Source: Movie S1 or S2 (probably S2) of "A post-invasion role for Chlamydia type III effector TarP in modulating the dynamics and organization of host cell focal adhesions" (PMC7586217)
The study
The authors examine what infection with the intracellular bacterium Chlamydia trachomatis, and its secreted effector protein TarP, do to the focal adhesions and movement of cultured host cells.

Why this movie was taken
It belongs to a cell motility assay comparing mock-infected with C. trachomatis serovar L2-infected mouse embryonic fibroblasts (MEFs). The file is not labelled. Its length and drawn tracks fit the mock-infected movie (S1) or the infected movie (S2); S2 is somewhat more likely, but the treatment is not certain. Infected cells were imaged from 20 h after infection, and a 5-h window was analysed. Single panel, grey DIC (transmitted light) with no fluorescent marker. The blue and green dots and lines are manual tracks added in ImageJ, each following the nucleus of one cell; not every cell is tracked. Frames are 10 min apart, 31 frames, about 5 h. No clock or scale bar is printed; the methods give a calibration of about 0.8 µm per pixel, if the file is at original size.

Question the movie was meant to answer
How do individual cells move over 5 h under this condition, and how far do they travel?

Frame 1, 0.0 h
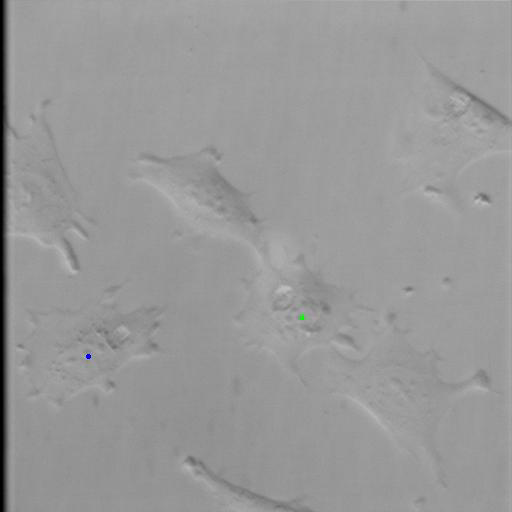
These are mouse embryonic fibroblasts, sparse enough to crawl largely as individuals. A fibroblast normally moves by pushing its front forward with actin polymerisation, gripping the substrate through integrin-based focal adhesions, and pulling its rear free with actomyosin contraction as old adhesions disassemble. Speed therefore depends on adhesion turnover: a cell that cannot let go stays put. The experiment asks whether *Chlamydia* alters this balance from inside the cell. TarP, which the bacterium secretes into the host, binds actin and vinculin in other work (PMC4663276), so it could plausibly stabilise adhesions.

At the start, the cells are well spread and at different stages of polarisation. The blue-tracked cell is flat with many short points around its margin and no dominant front, which suggests it is anchored on several sides. The central cell above the green-tracked one is elongated, with concave edges stretched between its attachment points, the shape expected of a cytoskeleton under tension. It tapers to meet the green-tracked cell, so contact may constrain both. Sharply outlined, granular bodies sit beside the marked nuclei of both tracked cells and inside the upper right cell. The companion motility movie, probably the mock-infected one, shows no such body in its cells, so these are probably inclusions and this is probably the infected culture; no label confirms either. Adhesions are unlabelled, and movement cannot yet be judged.

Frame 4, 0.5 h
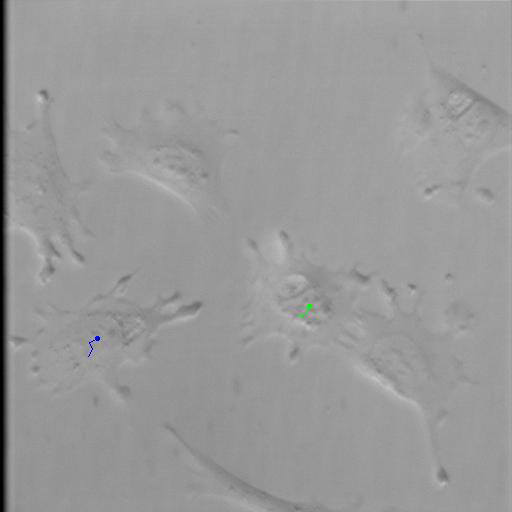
The upper central fibroblast completes a cycle of migration: it spreads forward, then lets go behind. Its rear, which had tapered to meet the green-tracked cell, first thins to a strand still held at its tip. By 0.5 h the strand is gone and the cell body has moved away from its neighbour. Meanwhile the front fans into a thin, ruffled lamella, as expected of branched-actin growth. Actomyosin pulling probably overcame the last rear adhesions, so adhesion release still works in this cell. The contact I thought might constrain both cells was therefore only a brief tether for this one.

The green-tracked cell barely shifts after separation and puts out short protrusions on several sides, including the freed one, so its forces probably cancel. The blue-tracked cell is starting to polarise: one side extends a thick protrusion and its nucleus advances a little toward that side. The most mobile cell here is untracked, so these two tracks may underrepresent the culture's motility.

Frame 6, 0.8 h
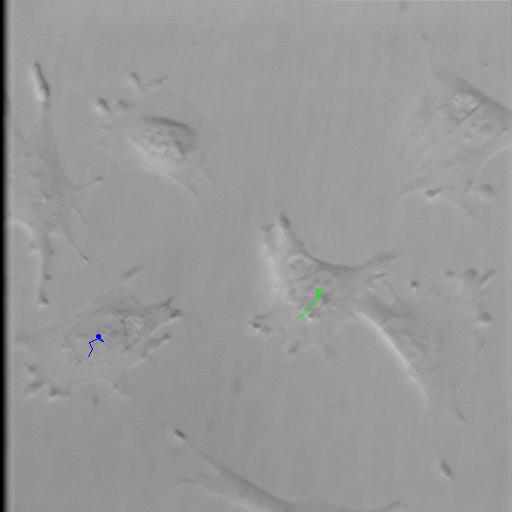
The green-tracked fibroblast is gathering its scattered protrusions into fewer anchored corners. Its upper margin loses several short points and draws into a smooth concave arc between two arms, as expected if actomyosin tension loads the remaining adhesions. Its nucleus advances steadily toward that edge, so the forces no longer cancel as I suggested at 0.5 h. The granular, rounded body beside it advances with the nucleus, as expected of an inclusion, since in other work inclusions are held close to the centrosome (PMC4582400); DIC alone cannot confirm this.

The neighbour on its right extends spiky protrusions away from the contact while its long tail thins. The tail tip still holds, so rear release is incomplete. The blue-tracked cell pulls back its thick protrusion and its track turns back slightly; the polarity I saw starting did not last, probably because the new front failed to anchor firmly. The upper central cell keeps advancing, its body now more compact behind a thin lamella. Motility thus differs cell by cell within one culture.

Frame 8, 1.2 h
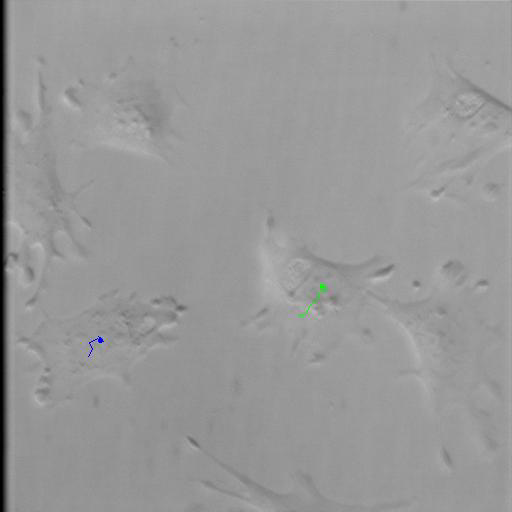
The right-hand neighbour spreads away from the green-tracked fibroblast while still tethered to it. Its body thins and widens on the free side, and its rear edge bows inward between the contact and the tail tip, both of which still hold. That curve suggests contraction is loading two surviving anchors rather than freeing them.

The green-tracked cell concentrates its grip: the forked arm merges into one thick tip as its nucleus advances more slowly. The blue-tracked cell ruffles on one side but stays anchored opposite, so its nucleus hardly moves. Protrusion alone does not carry a cell forward.

The upper central fibroblast again travels furthest, shedding its trailing strands as its body follows the front, so it is still releasing its rear. In the upper right cell the granular oval lies beside a paler region with several dark spots, probably its nucleus and nucleoli. The oval is then an additional body rather than the nucleus, which supports an inclusion there and, by likeness, in both tracked cells.

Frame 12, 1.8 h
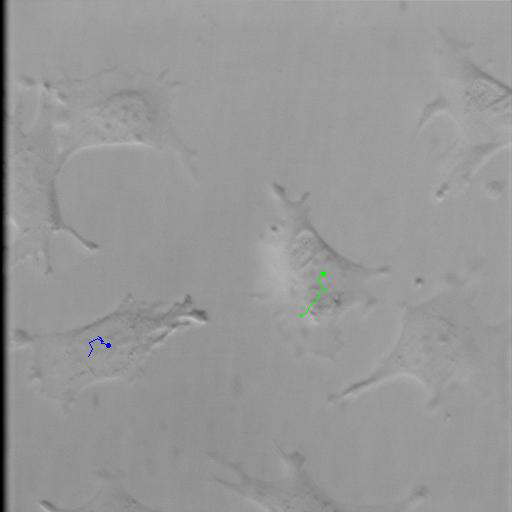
The most mobile fibroblast stalls as it meets the cell to its left. Its advance nearly stops, its thick body flattens until an oval, probably nucleus with nucleoli, shows, and the two margins join in one smooth arc, as if sharing tension. Fibroblasts in other work often halt on contact, and that probably applies here.

The right-hand neighbour reverses direction. A broad ruffled lobe grows from its old rear, its tail shortens to a stub, and a gap opens at the green-tracked cell by 1.7 h; the lobe then narrows into a pointed arm. Both anchors I thought were surviving have therefore let go or moved.

The blue-tracked cell gathers several competing fingers into one thick arm while its opposite ruffles subside. Its nucleus follows only slightly, so polarity is ahead of displacement. The green-tracked nucleus pauses, then advances as the cell builds a forked arm ahead of it.

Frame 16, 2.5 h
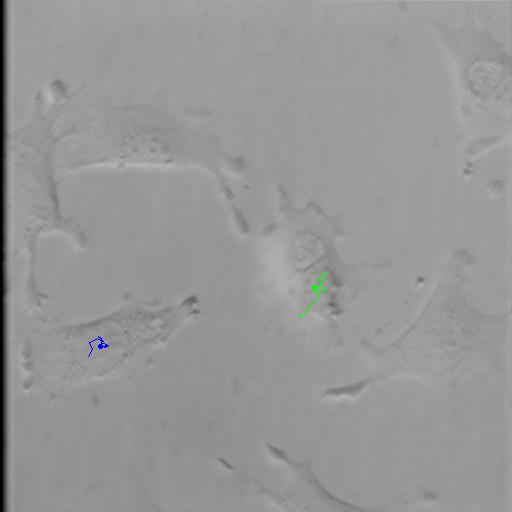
The stalled upper fibroblast begins to leave its left-hand contact by building a new front on its free side. It extends a long arm that reaches the green-tracked cell's margin by 2.2–2.3 h, then pulls back to two blunt fingers by 2.5 h, while its nucleolated nucleus follows the new direction. Its rear is still joined to the left-hand cell. Withdrawal after touching resembles contact inhibition, although a poorly anchored front could also collapse.

The green-tracked cell loses its forked front and side arm, leaving a thin strand probably still attached to the substrate, then grows short protrusions. Its track turns back while the adjacent granular oval hardly shifts, so the reversal may be the nucleus moving within the cell, or imprecise marking. That oval and the upper right cell's now cover roughly 1.5 to 2 times their starting area, as expected of inclusions filling with bacteria, though flattening of the cells could also spread them. The upper central cell, now flat enough to inspect, shows a nucleus with nucleoli and no such body.

The blue-tracked cell draws in its rear corner, but its front arm shortens too and its nucleus slips back: release without a net advance. The right-hand neighbour sends out another long arm while keeping its old one, probably dividing its traction.

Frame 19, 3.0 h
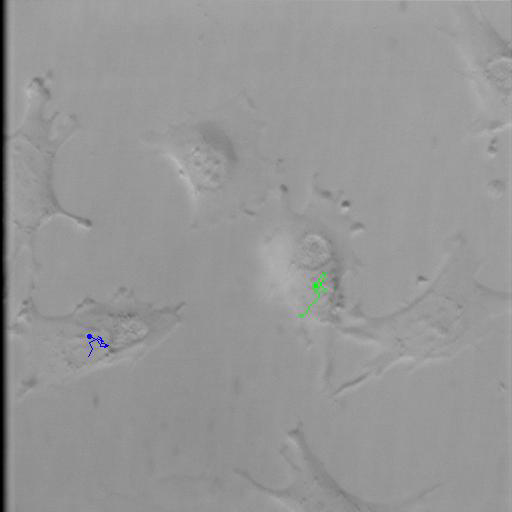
The upper central fibroblast completes its escape by releasing its rear. Its margin peels from the left-hand cell and narrows to a tail still reaching that cell at 2.8 h; by 3.0 h the tail is gone. The nucleus advances at a fairly even pace from 2.5 h, roughly 0.4–0.5 of its own diameter every 10 minutes, so it is already moving while the tail still holds. Contraction and the new front are probably pulling the body forward before the last rear adhesions fail. Meanwhile its long front arm gives way to a broad lamella, a better-spread front for traction.

The blue-tracked cell does the opposite: its front arm loses its thick tip and shrinks to a spike while its far side spreads. Both the track and the granular oval shift backward along the cell, suggesting the cell body moves. The nucleus has lost its gain along the cell's length but stays nearly half a nuclear diameter to one side of where it started.

The green-tracked nucleus barely moves despite ruffling ahead of it. The right-hand neighbour extends a corner back to this cell, closing the earlier gap.

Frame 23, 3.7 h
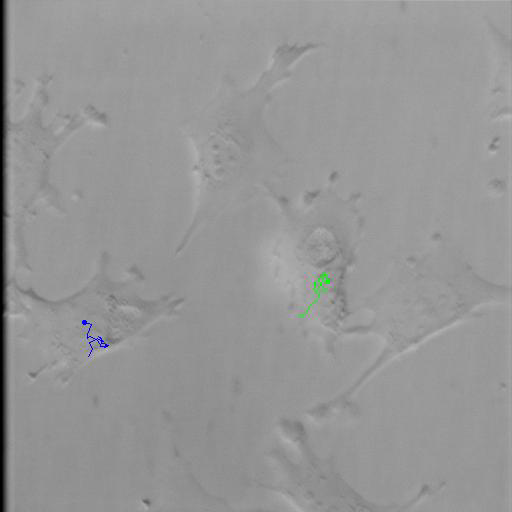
The blue-tracked fibroblast reorients, moving sideways to its long axis. Protrusions along its upper margin grow into larger points, then its nucleus advances that way, mostly from 3.3 to 3.5 h. The granular oval shifts in the same direction, so the body is probably being pulled by this new front, while thin strands still hold the opposite edge.

The left-hand cell shows how quickly grip can fail. Its tapered arm holds through 3.3 h and is gone by 3.5 h, leaving a straighter margin, as expected when tension overcomes an adhesion. By 3.7 h small ruffles return there and an upper arm has spread outward.

The upper central fibroblast trades its lamella for a long arm with a fanned tip, while the opposite side draws out into a thin tail. Its nucleus moves only modestly, probably held between these ends. The right-hand neighbour withdraws its upper arm and lengthens a lower one, again without much body movement. The green-tracked nucleus just wanders forward slightly, despite ruffling ahead.

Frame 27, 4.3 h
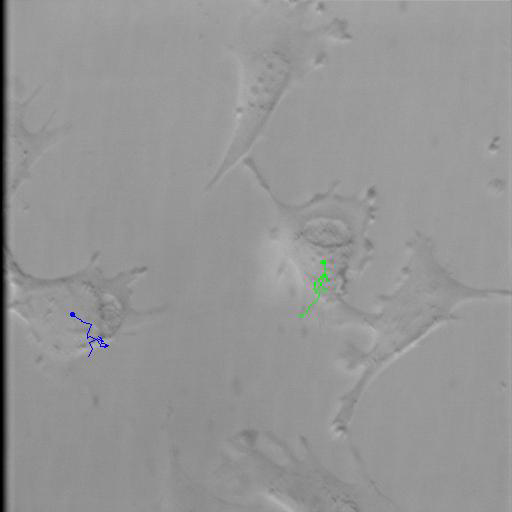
The upper central fibroblast makes its longest run so far by coupling front and rear, which pulled against each other at 3.7 h. Its front fans into a broad ruffled lamella, its side margins draw in to leave a narrow wedge, and its nucleus advances by nearly two of its own diameters. The tail tip creeps at first, then follows faster after 4.0 h, as expected if contraction is overcoming its adhesions.

The green-tracked cell's arm lengthens and thins as its tip follows this retreating neighbour. It may be an adherent tether being stretched or an active protrusion. The track and granular oval now advance together, so the body is probably moving. The oval widens and flattens across the direction of travel without losing its sharp outline, as a deformable inclusion caught between the front and the following nucleus might.

The blue-tracked cell loses its right arm by 4.0 h, leaving short fingers, and its track then moves away from that side: release precedes displacement here. The right-hand neighbour narrows and swings its lower arm while still bridged to the green-tracked cell. The left-hand cell withdraws, leaving thin strands, probably retraction fibres.

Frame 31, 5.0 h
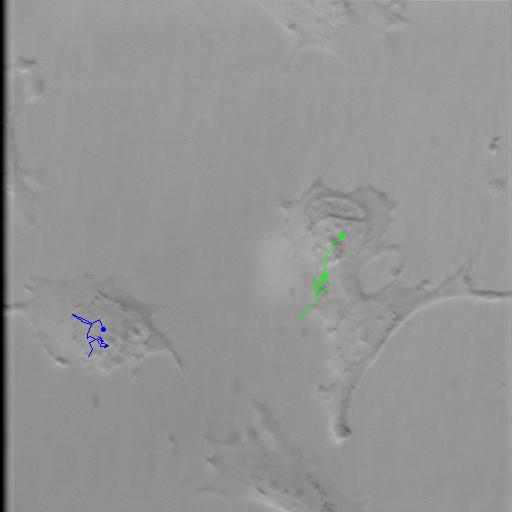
The upper central fibroblast releases its rear abruptly. Its long tail is gone by 4.5 h and the body is compact; the cell then respreads and carries on out of view. Stored tension probably recoiled once the last adhesions failed. The green-tracked cell's arm outlasts this neighbour's departure and shrinks to a short point only by about 4.7 h, so it was probably gripping the substrate rather than being a tether.

The green-tracked nucleus makes its steadiest run, and the granular oval ahead of it is pressed into a crescent against a rounder body. The track marks that rounder body, so it is probably the nucleus and the crescent probably an inclusion being pushed by it.

The blue-tracked cell sends a new arm out on its right by 4.5 h and loosens its left anchorage to a strand by 5.0 h. Its nucleus swings back by about 0.6 of a diameter, cancelling much of its recent gain, and the granular oval shifts the same way, so the cell body is probably moving and not just the mark. The right-hand neighbour withdraws its upper lobe and fills in toward the green-tracked cell, while its free edge tightens into an arc between two held arms. Motility remains strongly cell-dependent: the fast cell shows no inclusion-like body, but the slow right-hand neighbour shows none either.

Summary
These fibroblasts move by coupling protrusion at the front with contraction and adhesion release at the rear. Net travel depended mostly on whether the two acted together. The untracked upper central cell shed its rear by 0.5 h, stalled against its left neighbour near 1.8 h, built a new front, and freed itself by 3.0 h. It then ran fast, lost its long tail by 4.5 h and was leaving the field at 5.0 h.

The green-tracked nucleus advanced with pauses until about 2.0 h, slipped back by 2.3 h, recovered, then made a steady run after about 4 h. The blue-tracked cell kept forming and losing fronts while held on several sides. Its nucleus moved sideways at 3.3–3.5 h but swung back by 5.0 h. The right-hand neighbour repeatedly changed arms and ended bridged to the green-tracked cell.

Actomyosin tension and integrin adhesion turnover probably underlie these changes, but neither was labelled.

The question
The movie answers this partly. Movement was intermittent and differed between cells. From 0.0 to 5.0 h, the blue-tracked nucleus ended about 0.6 of a nuclear diameter from its start, after a winding path about five times longer. The green-tracked nucleus ended nearly two diameters away along a path of about 3.5. The untracked upper cell travelled a little over four diameters net and roughly eight along its path, by eye.

Assuming nuclei of 15–20 µm, the net distances are very roughly 10, 30 and 75 µm. The printed calibration would make nuclei implausibly large, so the displayed frames are probably enlarged.

The companion movie, apparently at the same scale, shows tracked cells moving at roughly twice this pace or more, and its cells lack the granular ovals seen here. This is therefore most probably the infected culture, and its two tracked cells fit the reduced motility the authors report. Two or three tracks per movie show a difference but cannot establish its size or that TarP causes it.

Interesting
1. Three cells here carry a sharply outlined granular oval, and two of these grew roughly 1.5- to 2-fold in area by 2.5 h. In the green-tracked cell the oval stays ahead of the nucleus and becomes a crescent by 5.0 h. Inclusions are held near the centrosome in other work (PMC4582400), and migrating fibroblasts place the nucleus away from the leading edge (PMC8043254), so an inclusion would sit where this oval does. My confidence is fairly high, because the upper right cell has a separate nucleolated nucleus. DNA, inclusion-membrane and centrosome labels would decide.

2. The fastest cell shows no inclusion-like body and moves about as far along its path as the companion's tracked cells. It may be uninfected or carry an inclusion too small to see. The right-hand neighbour also lacks one yet moved little, so my confidence is low. Tracking labelled infected and uninfected cells side by side would test whether the inhibition acts cell by cell. This fast cell also stalled on one contact and withdrew its arm after reaching another (1.8–2.5 h), suggesting contact inhibition, which fibroblasts are known for (PMC4761371); a weakly anchored front could also collapse.

3. The blue-tracked nucleus swings back between 4.3 and 5.0 h as a new right arm extends and the left anchorage thins to a strand. The granular oval moves with it, so the marks are probably not at fault. A cell held on several sides may shuttle its body between anchors, adding path length with little net travel. My confidence is moderate. Tracking nucleus and cell outline together, with traction force imaging and a paxillin reporter, would test it.

